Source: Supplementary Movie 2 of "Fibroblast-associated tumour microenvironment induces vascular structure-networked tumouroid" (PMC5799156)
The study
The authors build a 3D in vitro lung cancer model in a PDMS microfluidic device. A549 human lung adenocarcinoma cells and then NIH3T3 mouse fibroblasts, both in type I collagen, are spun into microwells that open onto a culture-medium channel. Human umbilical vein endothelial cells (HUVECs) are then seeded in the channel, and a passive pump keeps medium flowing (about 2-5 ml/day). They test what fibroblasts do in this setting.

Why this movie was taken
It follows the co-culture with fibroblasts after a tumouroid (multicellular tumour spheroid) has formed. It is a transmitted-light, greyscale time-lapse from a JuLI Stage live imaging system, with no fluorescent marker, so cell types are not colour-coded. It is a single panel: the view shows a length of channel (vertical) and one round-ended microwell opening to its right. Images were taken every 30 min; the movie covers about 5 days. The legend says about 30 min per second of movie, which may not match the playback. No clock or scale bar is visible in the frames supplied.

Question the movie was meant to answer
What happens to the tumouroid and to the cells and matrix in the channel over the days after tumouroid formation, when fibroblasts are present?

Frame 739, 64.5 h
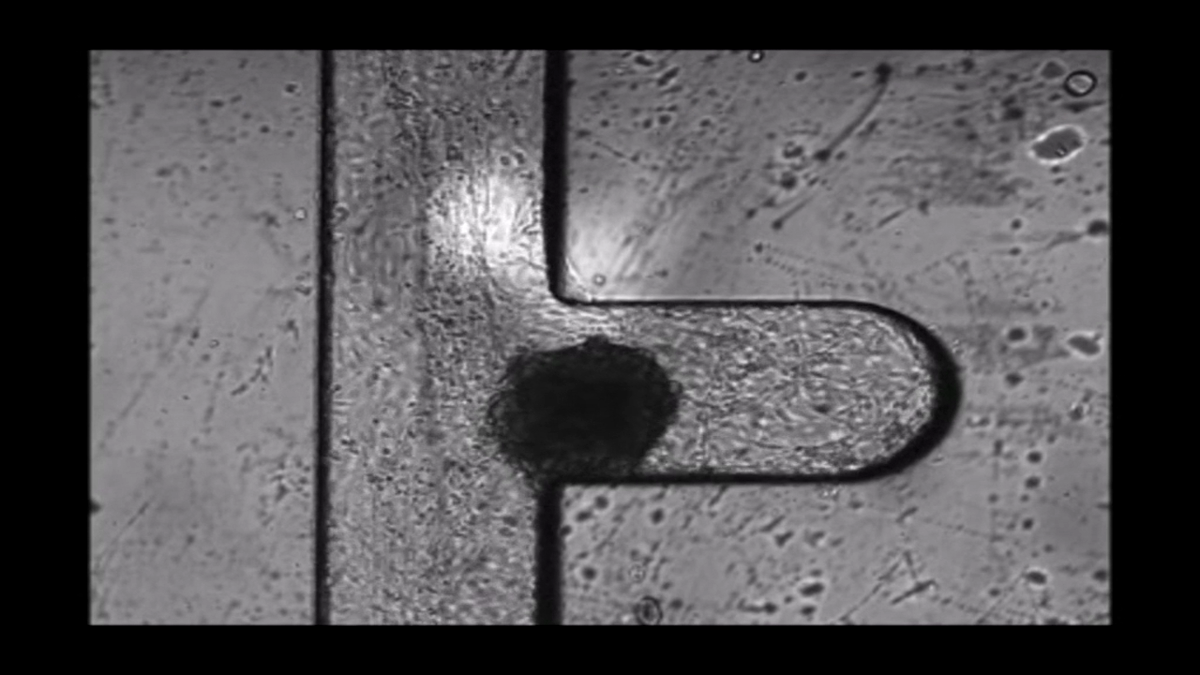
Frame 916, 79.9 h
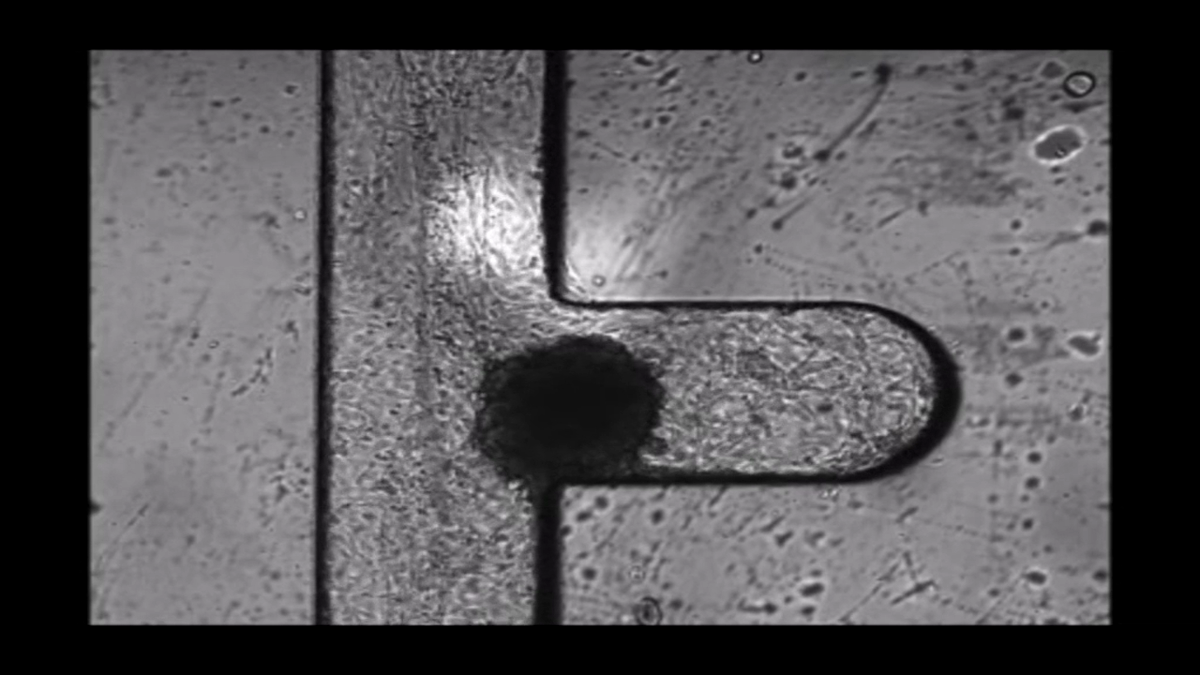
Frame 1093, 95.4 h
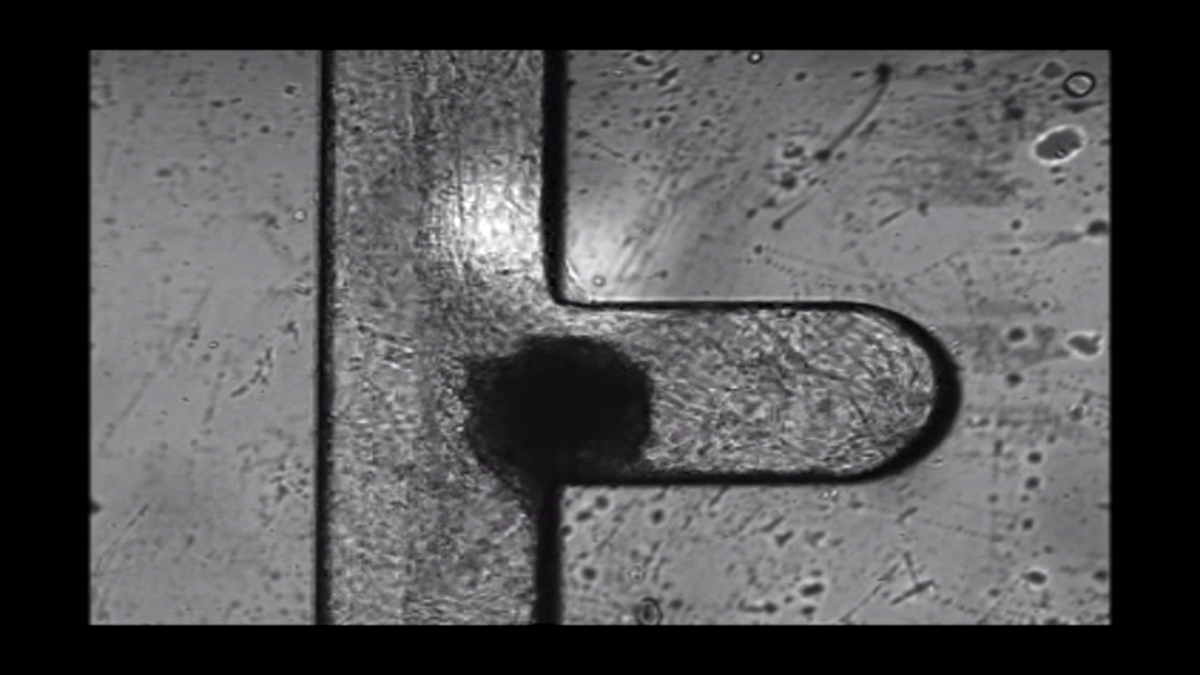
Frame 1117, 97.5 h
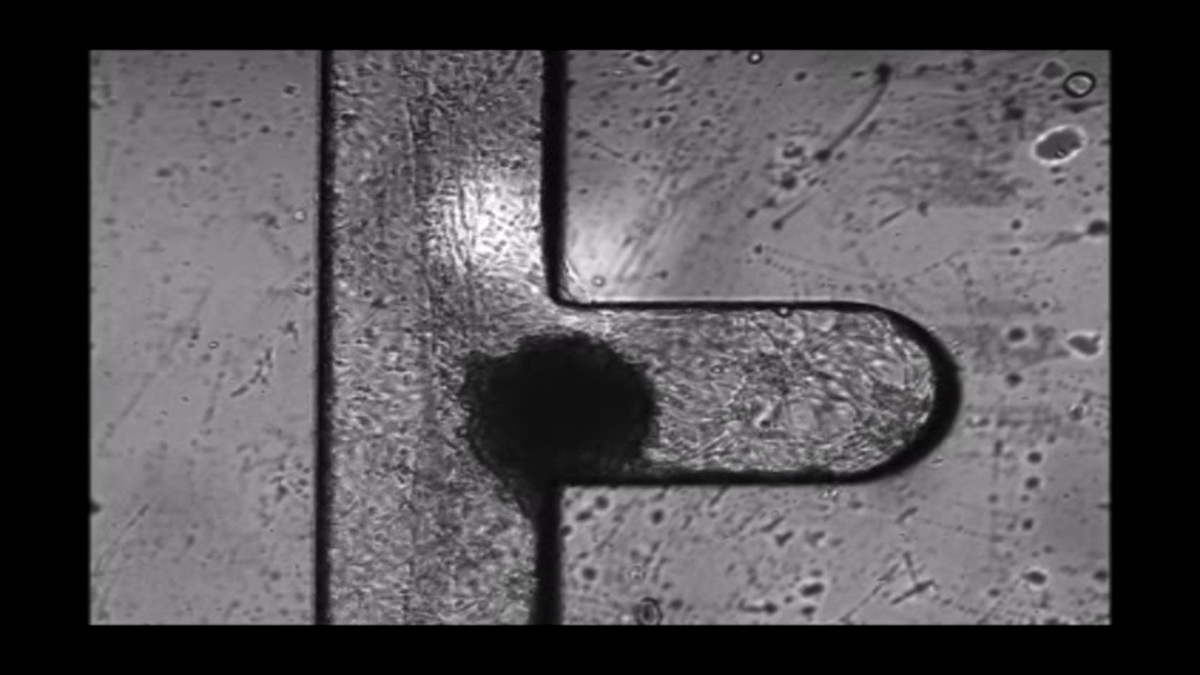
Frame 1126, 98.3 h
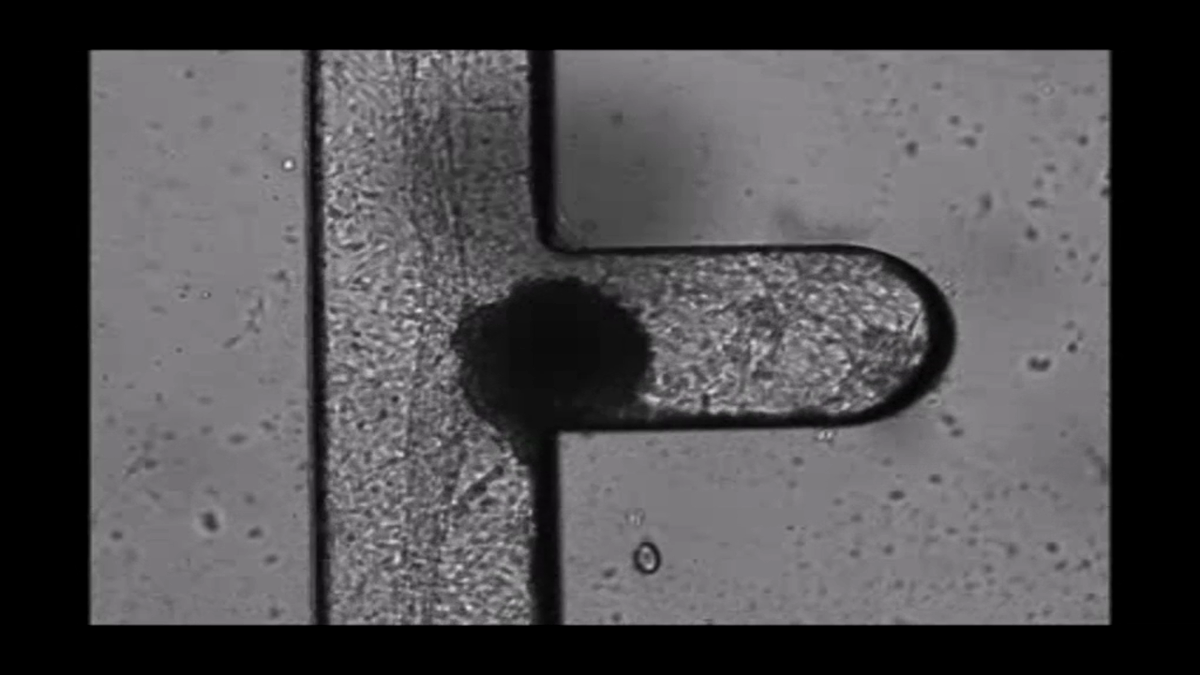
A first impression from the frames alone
The narrowing band does not leave bare channel behind it: a dense, finely granular cell carpet covers the vacated side. Seen: at early times elongated cells swirl across the channel. Late, the cords have drawn together, yet the zone toward the opposite wall is still full of short, granular, cobblestone-like cells. Inference: there may be two layers, a contractile upper sheet that gathers into the band and a stationary or newly grown monolayer beneath it. If the HUVECs are in the carpet, the central band might be mainly stromal, which matters for calling it a vessel-like tube. Established: confluent endothelium often looks cobblestone-like, but so can other confluent cells.

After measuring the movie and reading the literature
Cells still line floor beside narrowing band
In one tumour-on-a-chip movie, as an edge of cells and matrix draws toward the middle of the channel, the floor it leaves is seen first with thin, flat cells and later packed with cells, but the movie cannot tell whether this is a separate lower layer or the same layer filling in.

What could not be tested comes first. This is one well, one focal plane and no labels. Movie 1 shows the same well earlier, so there is no independent repeat, and nothing here can show directly that there are two layers.

What is seen: as an edge line draws toward the middle of the channel, cells are visible on its wall side in 12 of 12 enlarged frames from 70 to 1111. They are not a dense carpet from the start. Behind the withdrawing edge the cells are flat and faint, and local contrast in one strip drops from 9.7% to 5.7% by frame 583 before rising to 14.9% at frame 1111. Across the near-wall zone, contrast rises from 0.104 to 0.150 while the cell-free device area stays steady, so this is not a focus change. The coarser look after frame 1129 is partly a change of imaging set-up.

An automatic search for bare strips did not settle the matter. It flagged 362 of 8155 strips, concentrated opposite the tumouroid, but recognised only 63% of pasted cell-free strips. The claim that the floor is never bare therefore rests on visual inspection.

Motion gives weak support for separate layers. The edge strip moved inward faster than near-wall cells in 10 of 16 zone-by-time blocks, clearly in only 3. Opposite the tumouroid, near-wall cells first moved with the edge, and later cells moved back toward the far wall at 0.53±0.12 px per 30 min, in 1 of 4 zones. That is the behaviour the first reader said would refute two layers. I rate a sheet over a persistent floor layer and a single layer that thins and refills as equally likely, about 45% each.

The source paper shows this well in Fig 3a, with cells filling the floor outside its arrowheads, but does not comment. It calls the rolling object a HUVEC sheet in the text and a collagen sheet in the legend. Fig 2 does not show the channel floor over time. Supplementary Fig 6 has HUVEC-dye specks in the channel at days 4-5, which hints that some HUVECs remain. A mainly stromal band is opposed by VE-cadherin and CD31 staining, though CD31 also marks A549 here.

Endothelial structures over a supporting cell layer are known (PMC3951467), as are contracting NIH3T3 sheets (PMC7174313). What remains is a modest, unremarked caveat: in this well, not all of the lining visibly leaves with the band. A z-stack with VE-cadherin and a mouse-human nuclear marker would decide.

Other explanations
R1. One layer: the edge withdraws while trailing cells of the same layer stretch thin, then divide and crawl back. For: contrast falls to 5.7% as the edge passes and recovers; 1.02 ratio there; late -0.53±0.12 motion toward the far wall in 1 of 4 zones, the first reader's own refuting case. Against: cells are seen left of the edge from frame 70, before it moved. About 45%.
R2. Imaging change only. For: break at frame 1129. Against: the rise within one steady stretch. About 5%.
R3. Cells on the roof or debris in projection: cannot be excluded. About 5%.
Composition, untested in this movie. Supplementary Fig 6, one well, shows HUVEC-dye specks in the channel and NIH3T3-dye specks on the well floor at days 4-5; dye dilution or transfer limits this. 'Band mainly stromal' is opposed by VE-cadherin and CD31 in the tube (Fig 3g,h), though A549 also stained for CD31 (Supplementary Fig 4).

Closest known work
Nearest opened: PMC5799156 (source, opened): shows the covered floor in Fig 3a but does not discuss it. Nearest other: PMC3951467 (opened, passages): HUVECs form capillary-like structures on a supportive cell layer, and detach almost completely from another layer; differs in static plates, no gel contraction, no tumouroid. PMC7174313 (opened, passages): NIH3T3 sheet shrinks and folds around spheroids after triggered release; nothing on cells left behind in the passages read. PMC4149355 (opened, passages): MDCK sheet folds inward under collagen to form a lumen. PMC13274700 (search opening only): contraction of detached fibroblast sheets. Left as new: only that, in this one well, the floor beside a narrowing vessel-like band stays occupied and densens.

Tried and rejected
Bare-strip test: unspecific (63% of pasted and 73% of real cell-free strips caught), and 362 of 8155 carpet strips texture-poor, so it neither proves nor excludes brief bareness. Spot density as a cell count: dropped, because the cell-free device area also gives 32-47 spots per 10,000 px. Intensity-step edge tracker: lost the edge. First motion map: biased to zero by fixed marks. Slant-stack: mostly weak peaks; sustained rightward motion only in edge strips at y300-440. Orientation coherence: no change with time. Movie 1 as a replicate: same well. Seven searches found no report of this exact behaviour, but they match titles and abstracts only.

